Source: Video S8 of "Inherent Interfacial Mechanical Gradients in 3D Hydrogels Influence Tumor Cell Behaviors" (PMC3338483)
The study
The authors embed OSU-2 cells, human glioblastoma multiforme (brain tumour) cells isolated from a patient, in 3D Matrigel hydrogels supported on rigid glass. They compare cell shape, spreading, actin organisation and migration at different heights in the gel and at several Matrigel concentrations.

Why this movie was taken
It is one of a set of time-lapse movies filmed low (below about 50 µm) or high (above about 500 µm) in gels of 40, 55, 70 or 85% v/v Matrigel. This one is the high plane in 85% v/v Matrigel. Cells were pre-labelled with Cell Tracker Green CMFDA, a dye that marks whole cells (green); the grey image is transmitted light. Single panel, confocal microscope at 37°C and 5% CO2. Filming began about 16 h after embedding; the methods give one image every 20 min for 12 h. The gel can swell and move during filming; the authors corrected this by aligning frames. No clock or scale bar is visible in the frames supplied.

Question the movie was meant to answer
What shapes do the cells take at this height in the gel, and how, if at all, do they move over time?

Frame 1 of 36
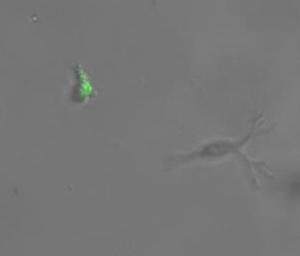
Two glioblastoma cells sit in a dense basement-membrane gel of mostly laminin and collagen IV, more than 500 µm above the glass, where they should feel the soft matrix and little of the rigid support. In such gels, cells typically advance by pushing out actin-driven protrusions, gripping matrix through integrins, and using actomyosin contraction to pull the bulky nucleus through pores that must be stretched or digested. The movie asks which shapes the cells adopt here, and whether they travel or only probe.

About 16 h after embedding, one cell is already strongly polarised. Its spindle-shaped body draws out into a single process at one end, while the other end forks into two arms that split again into fine tips, as though searching several paths through the matrix. The branched end is probably the leading one, but a still frame cannot show direction. The second cell is compact and tapered, with only short projections, so it is either less spread or extends out of this plane. It retains CellTracker in a patchy pattern, which suggests uneven distribution or vesicular dye. The branched cell shows no clear CellTracker signal, perhaps because of weak loading, dye loss or its depth relative to the optical section.

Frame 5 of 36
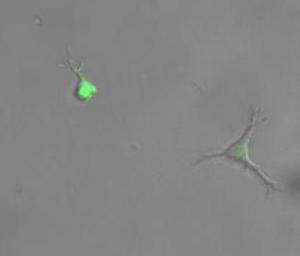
The branched cell is now migrating, which supports the forked end as its front. Over about 80 min at the stated interval, its body moves roughly half a body length into the fork and changes from a spindle to a triangle wedged between the two arms, while the rear process withdraws after it. Most specks shift less than a tenth of a body length, so gel movement alone does not explain this. The exception is a speck lying beyond the rear process and roughly in line with it, which moves toward the cell by about a third of a body length; the withdrawing process is probably dragging the matrix with it, although a single speck could be moving for another reason. The front tips gain little ground and the arms become straighter with fewer side branches, as expected if they are anchored and under tension. Probably actomyosin pulls the nucleus forward against integrin grips as the rear is reeled in.

The compact cell probes without travelling: its body rounds up in place while one process lengthens and sprouts several fine, probably actin-rich branches, and the small projection on its flank largely withdraws.

CellTracker brightens in both cells, but preloaded dye cannot be replenished, so rounding or a change in focal depth is likely. Dye loss no longer explains the branched cell's initial lack of signal.

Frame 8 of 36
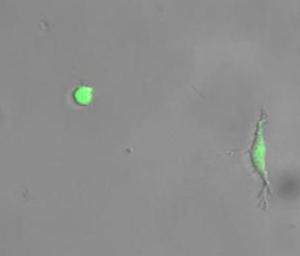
The migrating cell completes its move into the fork and turns its axis by roughly a right angle. Over about 60 min, its rear process thins, then largely disappears within one 20-min interval, leaving a faint thread and specks in line with it, perhaps retraction fibres or shed membrane. With that anchor gone, the body settles as a spindle between the former front arms, which become opposite poles. Probably the two arms' pulls now oppose each other. The lower arm does more than hold: it sprouts a fan of fine branches and swings into line with the other, so protrusion and grip are being renewed. Both ends remain branched, so neither is yet clearly the front.

The compact cell abandons its probe, shortening the branched process step by step until it is nearly spherical, with almost no displacement beyond gel drift. Lost adhesion with cortical contraction could explain this; rounding before mitosis is also possible, but no division is visible.

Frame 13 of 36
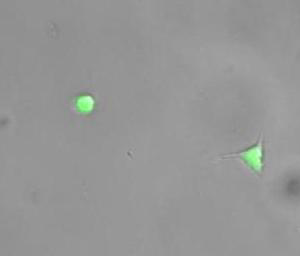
The migrating cell loses its standoff between opposite poles: neither arm wins, and both are dismantled. Over about 100 min the lower arm's fan is pruned to a single process and then a stub, while the upper arm shortens and the body contracts between them, so probably both grips weaken under continued actomyosin pull. Slight focus drift may hide some fine tips, but not the shortening of the body. CellTracker brightens for the first hour and then eases while the body is still compacting, so thickening alone does not explain it; the optical section is probably also moving through the cell.

A flank spike, facing the withdrawn rear process, grows, retracts, then re-forms and extends quickly in the last 40 min, pulling the body into a triangle. It follows the line of the old thread and specks, so the cell may be reusing matrix it already opened or left adhesive. A thin upper process also returns. Polarity has been reset, with little net travel beyond gel drift.

The compact cell stays round and loses its last faint projections. Its long, undivided rounding weakens the mitosis explanation.

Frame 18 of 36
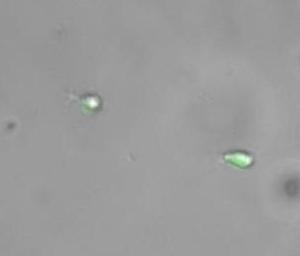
The migrating cell commits to the re-formed flank spike and hauls its body into it, heading back toward the territory its old rear process occupied. Over about 100 min the spike's base widens as the body enters, the opposite lower corner pulls in, and the upper process is then absorbed, turning the triangle into a teardrop. The body shifts by roughly half its length against or beyond the drift of nearby specks, but the spike's tip gains no ground. This repeats the earlier stroke: probably an anchored front with actomyosin drawing in the rest. The last 40 min bring mainly rear rounding, with only a faint stub ahead, so the body is still being drawn up behind a front that has stopped advancing, and net travel stays small.

The compact cell resumes probing: a fine projection appears on one side, lengthens over about 40 min and persists, while the body moves only with the gel. Rounding was therefore a reversible pause. CellTracker weakens in both cells, most in this one, and its transmitted-light centre brightens, so the focal plane is probably leaving them; this could exaggerate the projection's appearance.

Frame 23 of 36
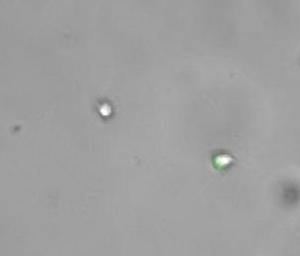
The migrating cell keeps travelling along its spike direction but now as a compact, nearly round body without a visible long arm. Over about 100 min the blunt front advances while the rear comes in faster, mostly in the first hour, moving the body more than half its former length against or beyond the drift of nearby specks. Rear actomyosin contraction probably pushes the body into space already opened in the matrix, though thin protrusions outside the focal plane could still be pulling. At the end the trailing side draws out into a small point.

The compact cell shifts for the first time clearly beyond gel drift, by about a third of its diameter and mainly in the first 40 min. It moves away from its projection, which is drawn in and gone by about 80 min, so that process ended as a tail, not a front. The cell then sits round. Its CellTracker signal vanishes early while its transmitted-light outline persists, suggesting that it left the confocal section; depth movement may therefore contribute to the apparent shift.

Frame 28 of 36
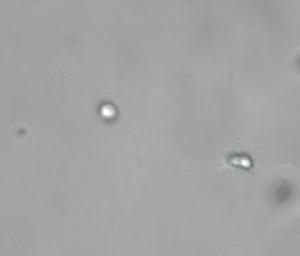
The migrating cell reverses once more: what had been its trailing side becomes the front, and the cell heads back the way it came. Within 20 min a thick process about one body length long shoots out from the small rear point, away from the old spike direction, so the compact state was a pause between protrusions rather than a lasting switch in mode. The tip then gains little ground while the process widens, and most of the cell body shifts into it around 60–80 min. By 100 min the former front has drawn in as the new rear, leaving a short, two-lobed oval displaced by about three-quarters of its former length. Specks close by barely move, so this is locomotion, and it roughly cancels the previous stroke. Probably the new front grips matrix while actomyosin draws the bulky nucleus after it. The knobbly early outline could mean blebbing, but frames this far apart cannot resolve bleb cycles. The two bright lobes may reflect squeezing through a tight spot; separate daughter cells are not visible.

CellTracker disappears from this cell within the first hour while its outline persists, as it did earlier in the neighbour, so both bodies now probably lie outside the confocal section and fine processes could be missed.

The compact cell remains round apart from slight, transient elongation and moves only with the gel, so its previous shift did not begin sustained migration.

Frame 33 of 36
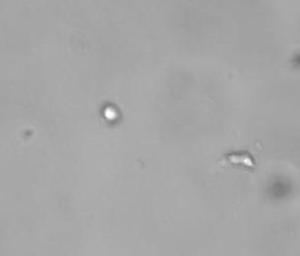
The migrating cell stops travelling and holds a stretched shape instead. Within the first 20 min its rounded oval becomes an angular wedge with drawn-out corners, which it then keeps for about 80 min while its body moves no more than nearby specks. Such a stable shape suggests that contractile pull is balanced by matrix grips at both ends, so this is probably a tethered pause rather than loss of adhesion. Faint extensions lie at one end, and a small separate-looking body appears beside the other and persists. It could be an out-of-plane piece of protrusion, shed membrane or gel debris.

The two bright lobes remain within one continuous outline without separating, which argues further against division. Because they persist without any advance, they are also weak evidence for squeezing; light refracted by the thick body could produce them.

The compact cell stays essentially round and drifts with the gel, so the two neighbours are now equally immobile but differently shaped.

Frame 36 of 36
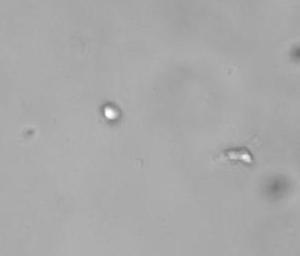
The migrating cell holds its tethered pause through the last 60 min: its angular wedge and two bright lobes persist, and its small shift is similar to that of a nearby speck, so it reflects gel movement rather than locomotion. Faint extensions remain at one end, indicating probing without traction that moves the body. The small body beside the opposite end keeps roughly its distance from the cell, and a faint streak now seems to bridge them. That slightly favours an out-of-focus protrusion or retraction fibre over loose debris, although focus drift could produce the streak.

The compact cell stays round and essentially in place, apart from trivial changes in outline.

Over the movie, one cell made intermittent, direction-changing strokes between stalls, while its neighbour mostly probed and rounded. Neither visibly divided. Because they share the same gel, their difference probably reflects cell state or local adhesion and pore structure, but two cells cannot separate these.

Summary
Two glioblastoma cells share a dense laminin-rich gel, far from the rigid glass. One moves in strokes: its protrusions extend, their tips hold while the body draws in, and the rear then releases. This probably combines integrin grip with actomyosin pull. From 0 to 140 min it drew its body nearly one body length into its forked front, lost its rear process and turned by roughly a right angle. By 240 min it had dismantled both arms and extended a new spike the opposite way. From 240 to 440 min it followed that spike back toward its old territory, first as a teardrop and then as a compact body. From 440 to 540 min it reversed again: its trailing side shot out a thick process and the body followed, returning to about where it had been at 340 min. From about 560 to 700 min it held an angular shape without travelling. Its neighbour extended one branched process by 80 min, was nearly round by 140 min, probed again around 340 min, shifted slightly, then stayed round. Neither visibly divided.

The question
The movie answers partly. Shapes ranged from a spindle with branched processes (frames 1 and 8) to teardrop, oval and wedge (18, 28 and 36), while the other cell was mostly round from frame 8. One cell moved back and forth by intermittent strokes, mostly protrusion-led: out (frames 1 to 8), back (13 to 23), out again (23 to 28). The last two nearly cancel, so net travel was small, perhaps half a body length or less. The neighbour mostly moved with the gel. Specks on the two sides of the field drift toward each other, and CellTracker fades from both cells, first the neighbour and then the migrating cell, while their outlines persist. The focal plane therefore probably left both cells, which hides vertical movement and fine processes late on. Two cells cannot establish what is typical. The companion film low in the same gel shows longer, persistently spindle-shaped cells, but one pair of films cannot isolate height from other differences.

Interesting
The migrating cell reversed twice. Its first reversal followed the line of its withdrawn rear process, where a thread and specks had remained, so it may reuse matrix it had opened or left adhesive. The reversals are clear, but track reuse is a guess. In other work, human U87 glioma cells confined to narrow adhesive lines also shuttle back and forth, driven by actomyosin [PMC3972233]. Fluorescent laminin, a membrane label and protease inhibition would test reuse here.

The gel may report the cell's pull. A speck beyond the rear process moved toward the cell by about a third of a body length in the first 80 min, far more than most others, then slipped partly back as that process vanished. This fits matrix dragged by the withdrawing rear and partly recoiling, but it is one speck. Beads tracked in depth, with and without myosin inhibition, would test it.

Both cells lost their elaborate branching over the movie. Loss of focus can hide fine tips, but cells filmed high in the 40% gel also shorten and round while CellTracker remains visible, so rounding itself is probably real. Weakened adhesion, greater contractility or light damage could cause it. Z-stacks with an actin reporter, compared with rarely illuminated cells, would separate these.

The neighbour rounded, sent out a new process, then rounded again without dividing. This suggests a reversible failure to keep a grip rather than mitosis or death. I am moderately sure of the sequence, but not the cause. Imaging viability, cell-cycle and adhesion reporters, with mild Rho-kinase inhibition, could test whether contractility terminates probing.

